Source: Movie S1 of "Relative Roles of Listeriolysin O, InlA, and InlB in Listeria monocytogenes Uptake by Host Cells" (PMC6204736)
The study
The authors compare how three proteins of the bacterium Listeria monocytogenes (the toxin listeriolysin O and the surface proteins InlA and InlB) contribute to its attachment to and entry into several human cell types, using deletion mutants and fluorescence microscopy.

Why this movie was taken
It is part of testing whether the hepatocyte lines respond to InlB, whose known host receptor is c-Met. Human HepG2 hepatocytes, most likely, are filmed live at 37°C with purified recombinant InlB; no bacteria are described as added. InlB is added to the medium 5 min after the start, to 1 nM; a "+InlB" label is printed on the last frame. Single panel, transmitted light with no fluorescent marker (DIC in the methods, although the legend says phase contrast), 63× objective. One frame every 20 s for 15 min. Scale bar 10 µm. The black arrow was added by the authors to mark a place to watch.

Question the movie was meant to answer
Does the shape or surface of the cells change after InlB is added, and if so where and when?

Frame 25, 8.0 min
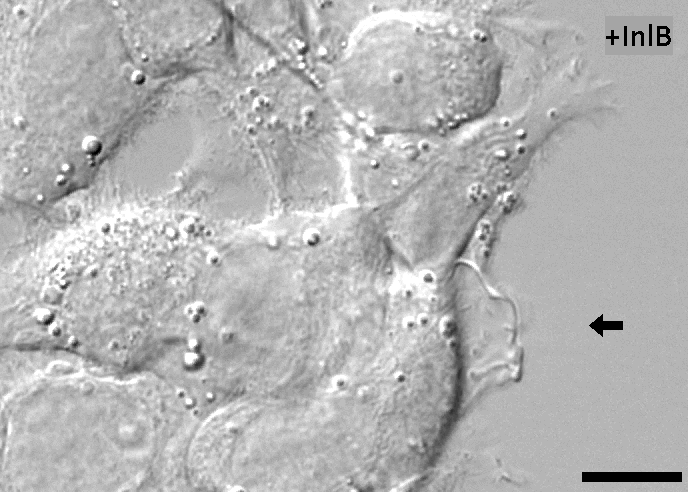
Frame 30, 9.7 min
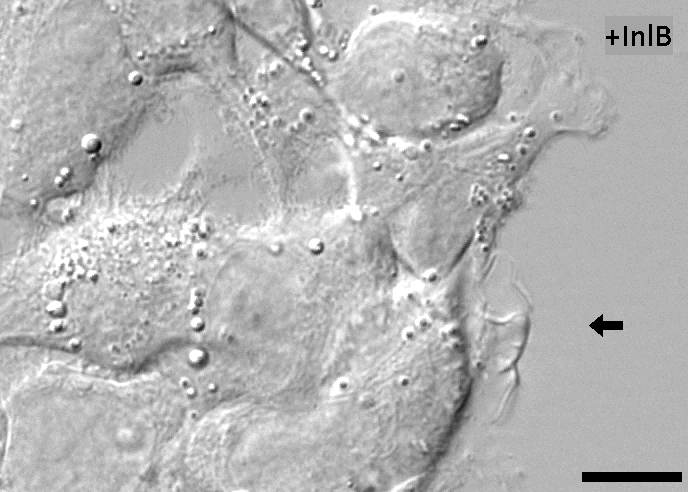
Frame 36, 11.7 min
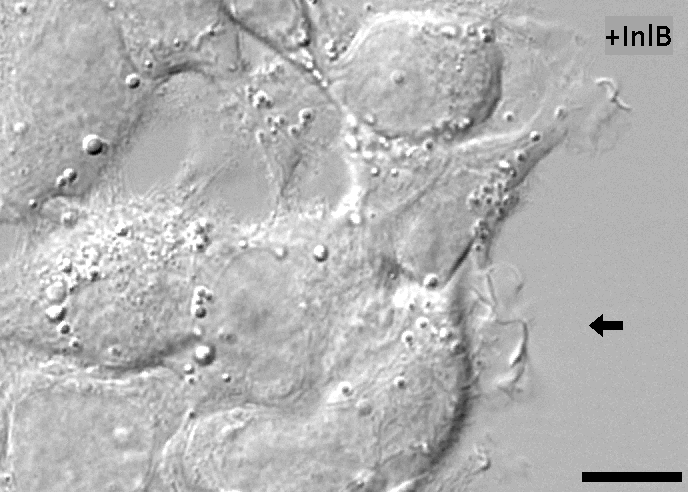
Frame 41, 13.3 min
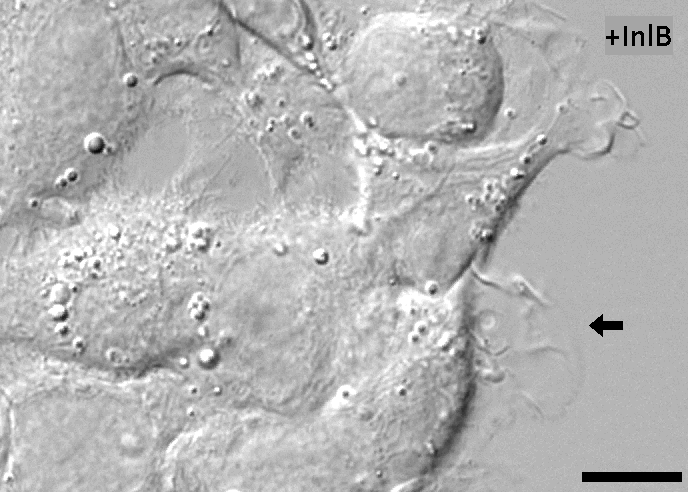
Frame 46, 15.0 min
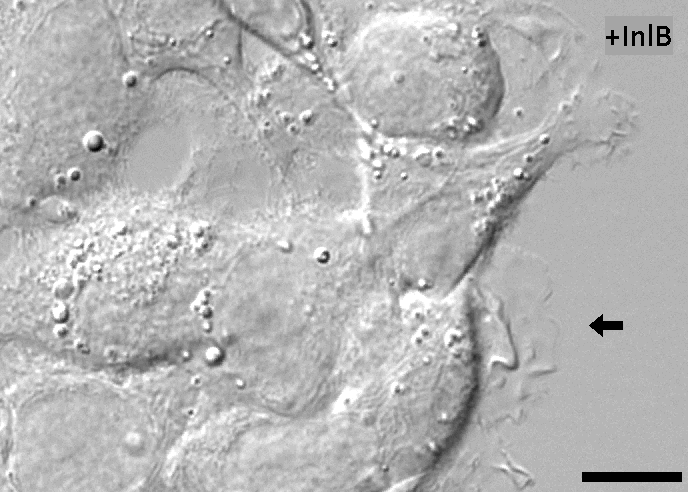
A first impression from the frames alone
Sheets restart about every two minutes, just outside the previous fold. Seen: new sheets are distinct near 6.7, 8.7, 10.7, 12.7 and 14.7 min, and each later one lies outside a fold that is still collapsing. The edge therefore does not reset to the cell body. Established: protrusion-retraction cycles and actin waves are known in other cells. Inference: a refractory period or delayed feedback (Rac, membrane tension, adhesion) could set the interval, and the thin layer left outside each fold could be the site of re-nucleation. Regular cycling under a constant dose is not addressed by the background.

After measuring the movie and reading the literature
One cell edge ruffles every two minutes
After a Listeria surface protein was added, one edge of one liver-derived cell threw out a thin sheet about every two minutes for four cycles, with each later sheet appearing beyond a fold that was still collapsing.

What cannot be tested comes first. This movie has no actin or Rac marker, no inhibitor, no second dose and no replicate, and the no-InlB control described in the Methods is not supplied. Why the edge cycles is therefore open.

What is seen is one edge of one HepG2 cell. A thin sheet spreads, its rim lifts into a fold, and the fold travels inward. Four complete cycles follow InlB and a fifth begins; none occur before it. Outer-edge maxima fall at 6.7, 9.0, 11.0 and 13.0 min, and autocorrelation of the averaged edge peaks at 2.0 min, p about 0.01 against correlated noise. A whole-field scan ranks this edge top. At all three complete handovers the new sheet is visible while the old fold persists. At its minima the outermost material still lies 6.4-7.0 µm beyond the visible cell-body border.

Several measurements cut against a clean clock. Spectral tests in neighbouring strips give p of 0.05 and 0.12. Separate bands along the edge carry extra small events, with CV 0.34. None of the other three movies shows a 2 min rhythm; Huh7 and Hep3B give weak peaks near 3.3 min, and the second HepG2 edge one near 3.0 min. The edge was also picked for its ruffles.

The idea that a layer left outside each fold seeds the next sheet was measured in a check. Just after the fold lifts, relief 2-3 µm outside it is near background in three of four cycles; the third is unclear. It rises some frames later, in all four. This favours new spreading, though DIC could miss a very flat layer. A thin skirt already existed before InlB, so restarting beyond the cell body is not surprising.

The most economical reading, inferred, is ordinary peripheral ruffling in which the interval is about one sheet's lifetime. A refractory period remains possible. Since new sheets start before collapse finishes, collapse does not strictly gate them, but four cycles cannot decide.

The paper states that InlB causes dynamic ruffles absent without it; Fig. 4 and the supplement contain no ruffle timing. The nearest paper opened models repeating lamellipodia with refractory recovery in PtK1 epithelial cells at about 10-12 min; extension followed by rim ruffling is known after Rac1 activation. What remains is a shorter interval and the overlap, on one edge: a new case of known behaviour.

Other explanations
1. Refractory period or delayed feedback (Rac, tension, adhesion) sets a true period. For: intervals 1.7-2.3 min, 2.0 min autocorrelation peak. Against: 1 edge only, 0 of 3 other lines, and 3.0 min rather than 2 min near the other HepG2 edge. Deciding tests (reporters, inhibitors, dose) cannot be run. About 15%.

2. A thin layer left outside each fold seeds the next sheet. Tested in a check by fine relief 2-3 µm outside the fold, with known faint sheets as positive control (34-60% of windows above the 99% background level). Just after lifting it is near background in 3 of 4 cycles: 2-9% (frames 23-24), 0-7% (29-30), 2% (43-44). It is 13-15% in the third (35-37), so that cycle is unclear. Relief rises later, at frames 25-26, 31-32, 38 and 45. This favours new spreading over a remnant; a very flat layer could escape DIC. About 7%.

3. Chance: irregular ruffling that looks periodic over four cycles on a chosen edge. For: spectral p up to 0.12, CV 0.34 in separate bands, long-lag peaks elsewhere. Against: this edge ranks top in the scan. About 15%; overlaps with the best account.

4. Focus, drift, splicing or the liquid addition itself as source of the cycling. Jitter and the single background step do not recur with the cycles. Under 3%. Without the control movie, a triggering effect of adding liquid cannot be checked by me.

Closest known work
Nearest opened: PMC3914813 (Zimmermann and Falcke 2014; passages). Same: repeated lamellipodia, near-regular when noise re-excites an edge as its refractory period ends, a new one forming right after collapse; fitted to PtK1 epithelial cells. Differs: period about 10-12 min, amplitude 5-10 µm; no InlB, no lifted fold. Left as new: a 2 min interval after InlB on one HepG2 edge, with the next sheet starting before the old fold is gone.

PMC4029798 (PC-3, photoactivated Rac1; opened, passages). Same: flat extension, then ruffling at the rim. Differs: trigger and cell; no interval in the passages read.

PMC8266394 (Cas-BCAR3 and lamellipodia; opened, passages). Same: concerns ruffling. Differs: no fixed interval in the passages read.

PMC8042924 and PMC9140127 (Rac1 ruffles; growth-factor dorsal ruffles): search results only, not opened. PMC3318140 (Ryan 2012, excitable XTC lamellipodia): tried, unavailable, known only by citation. My eight searches found nothing on ruffle timing after InlB; the collection is open papers only.

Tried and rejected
The 12 px block map failed its positive control in the main movie, so its nulls in other movies were discarded; the strip and box scan passed and was used. The automatic 'fold x' column in a check often latched onto the cell border and was dropped. Separate-band peak counts include small extra events and weaken the regularity. A first version of this report judged the layer outside the fold by eye; a check now measures it, and its support is 3 of 4 cycles, not all. Eight of ten searches used.

